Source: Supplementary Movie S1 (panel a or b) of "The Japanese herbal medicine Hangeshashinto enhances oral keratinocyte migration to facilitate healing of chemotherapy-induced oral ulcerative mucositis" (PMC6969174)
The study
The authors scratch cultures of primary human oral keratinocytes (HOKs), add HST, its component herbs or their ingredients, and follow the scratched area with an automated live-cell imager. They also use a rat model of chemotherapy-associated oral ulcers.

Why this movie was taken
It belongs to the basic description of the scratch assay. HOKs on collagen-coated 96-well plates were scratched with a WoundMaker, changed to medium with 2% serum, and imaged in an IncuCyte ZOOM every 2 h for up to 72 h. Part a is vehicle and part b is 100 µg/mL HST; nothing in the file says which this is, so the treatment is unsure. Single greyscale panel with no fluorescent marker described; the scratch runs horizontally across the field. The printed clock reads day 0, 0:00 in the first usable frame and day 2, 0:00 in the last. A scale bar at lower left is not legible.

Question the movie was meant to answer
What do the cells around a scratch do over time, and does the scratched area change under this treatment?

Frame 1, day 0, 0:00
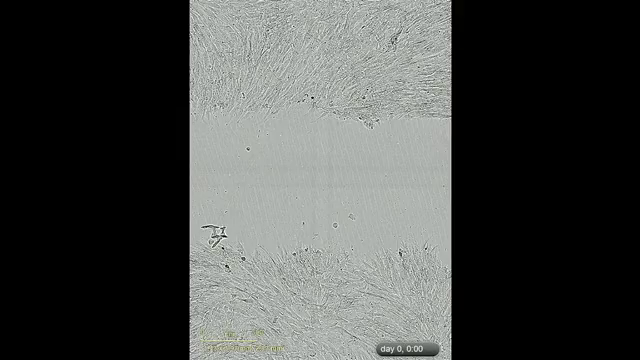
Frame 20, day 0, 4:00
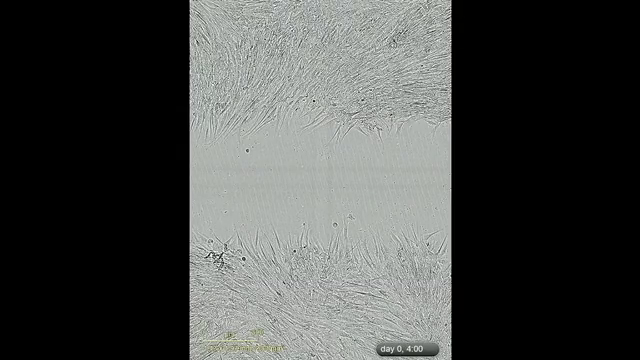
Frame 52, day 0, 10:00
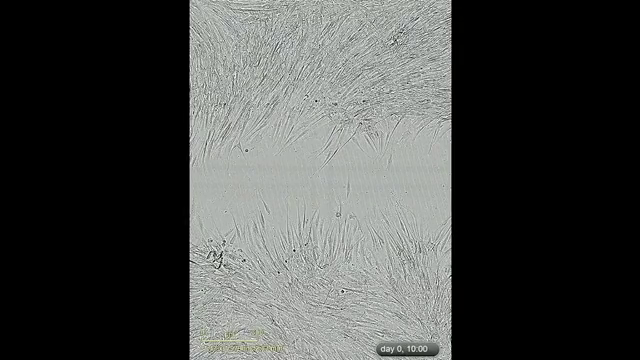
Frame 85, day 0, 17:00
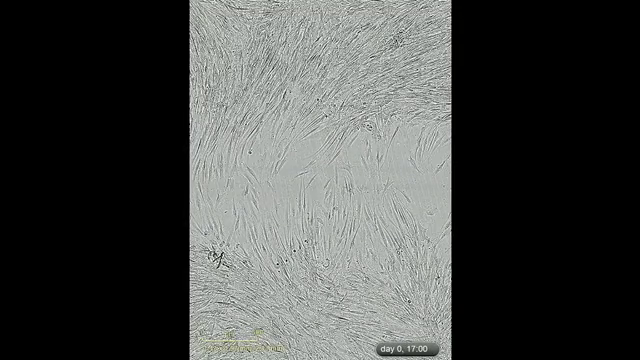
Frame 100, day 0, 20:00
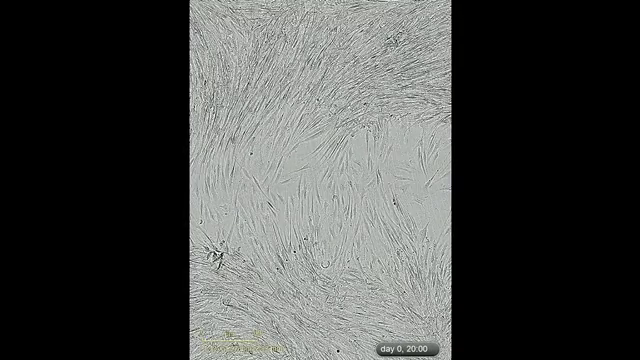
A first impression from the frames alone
Cells described as oral keratinocytes look and migrate like fibroblasts, and the clock does not match the stated imaging interval. Frames: sheets are spindle-shaped and swirled at time zero. Cells leave singly, interleave without a seam and keep sliding after meeting. The images also change at about every printed hour, whereas the background says imaging every 2 h. Known: cultured keratinocytes are typically cobblestone and often move as sheets. Inference: contaminating fibroblasts, a mesenchymal-like keratinocyte state, or a movie from a different run from the one in the methods. The timing mismatch alone is minor, but together they make provenance worth checking.

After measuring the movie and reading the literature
Cells called oral keratinocytes look like fibroblasts
In both wound-healing movies, with and without the herbal drug, nearly all measurable cells in the wound are long spindles like connective-tissue cells rather than mouth-lining cells, but neither the movies nor the paper contain a test that shows which cells they are.

The test that would decide this, a lineage stain, does not exist for these cells and cannot be run on a movie. What follows is a shape argument.

Gingival keratinocytes in an authenticated culture are polygonal and advance as a sheet. Here, from the first image, both banks are swirled bundles of spindles, with local alignment of 0.37-0.38 against 0.08 for equal-texture noise. In the gap, 96 of 115 segmented bodies have an aspect ratio above 3 (HST 75 of 91, vehicle 21 of 24); isotropic texture gives 31 of 281. Against this, 19 of 115 are not above 3, and a cruder segmentation gave medians of only 1.9-2.8.

Pioneers appear to leave singly, and the banks interleave without a seam on the left; this is by eye. Sliding after contact is partly borne out: 42 of 97 reliable windows in the HST gap shift by at least a pixel per hour at 24-48 h, with no drift; 55 do not, and 83 of 180 could not be matched.

The file is the HST arm. The vehicle movie has the same spindle cells from time zero, so in these two wells neither HST nor the scratch makes the shape.

The clock claim is correct in both files: 49 real images, one per printed hour, while Methods and supplement say every 2 h. Figure 1a's 24 h panel resembles day 1, 0:00, so this is the published experiment, probably scanned hourly and described loosely. The 'different run' idea fails.

Who are the cells? The paper names a commercial lot grown with 10% serum and gives no keratin, vimentin, passage or morphology statement that I could find. Figures 2, 4 and 6 hold graphs only. I infer mostly fibroblasts, about 0.6. Keratinocytes in a mesenchymal-like state remain possible, about 0.28; such cells occur at wound edges as a minority. A mixture gets 0.10. CXCR4 dependence and CXCL12 induction fit stroma but do not show it.

If the fibroblast reading is right, HST still raises gap entry, but 'oral keratinocyte migration' would not follow. Lineage can matter: saline rinses moved gingival fibroblasts, not oral keratinocytes. The claim covers two wells. Keratin 14, E-cadherin, vimentin and a fibroblast marker on lot 5854 after serum expansion would settle it. Fibroblast contamination is a familiar hazard; what is new is only that this data set fails the visual criterion.

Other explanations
1. Keratinocytes in a mesenchymal-like state from serum, calcium or passage (0.28). For: spindle, singly migrating keratinocytes co-expressing keratin and vimentin occur at mouse wound edges; virus-infected oral keratinocytes turn spindle-shaped. Against: a check is a minority of edge cells, here whole sheets at time zero, so the scratch cannot be the cause. Shape alone cannot exclude it.
2. Mixed culture, keratinocytes under or among fibroblasts (0.10). For: flat epithelial cells can be faint; 19 of 115 gap bodies are not above ratio 3. Against: no polygonal patch visible.
3. Movie from another experiment or cell type (0.02). Against: both files match Fig 1a by eye.
4. Imaging or compression making cells look elongated: rejected. Same-method isotropic texture gives 31 of 281 above ratio 3, and isolated cells point in many directions, not along the plate stripes.
5. HST causes the shape: rejected for these two wells; vehicle is spindle-shaped at 0 h and throughout.
6. Clock: real hourly scans described as 2-hourly (most likely) or a relabelled clock. Interpolated frames excluded. Fig 1a's 24 h panel resembles clock day 1 0:00 by eye; not registered in pixels.

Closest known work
Nearest: PMC12507993 (opened): authenticated primary gingival keratinocytes are cobblestone, keratin-positive, vimentin-negative, advance as a sheet, and spindle cells would suggest mesenchymal contamination or EMT. Same criterion, opposite culture. Left as new: only that this published HOK data set fails that visual criterion in both movies.
PMC6969174 (opened; source): same images, no comment on identity.
PMC8822321 (opened): same group, vendor, medium and stated 2 h interval; HST raises CXCL12; no keratin or vimentin check in the passages read.
PMC12621343 (opened): ScienCell HOK lot 17787 in 10% FBS; no lineage marker in the passages read; PGE2 assay, not scratch.
PMC7596476 (opened): spindle, individually migrating keratinocytes at mouse wound edges; a minority, not a whole sheet.
PMC12421897 (opened): immortalised oral keratinocytes spindle-shaped after KSHV or HPV; different trigger.
PMC4956236 (opened): saline rinse moved gingival fibroblasts, not oral keratinocytes.
PMC10514857 (opened): scratch-assay standardisation; no identity comparison used here.
PMC13391863 (not opened; abstract): cell authentication problems.

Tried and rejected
Edge-energy segmentation of gap cells gave medians 1.9-2.8, against the reading; it joins neighbours and cuts tails, and was replaced by dark-body segmentation with a texture null. Early gap coherence rejected: striped bare plastic scores 0.45-0.47. Interpolated hourly frames rejected with true blends as control. Different-run provenance rejected by eye against Fig 1a; no pixel registration. The sliding test failed to run first and was redone. No single-cell tracking, no defect count, no count of cells inside the sheets. Marker staining and the instrument log cannot be obtained. Six searches found no published challenge to this lot, but they cover titles and abstracts only.

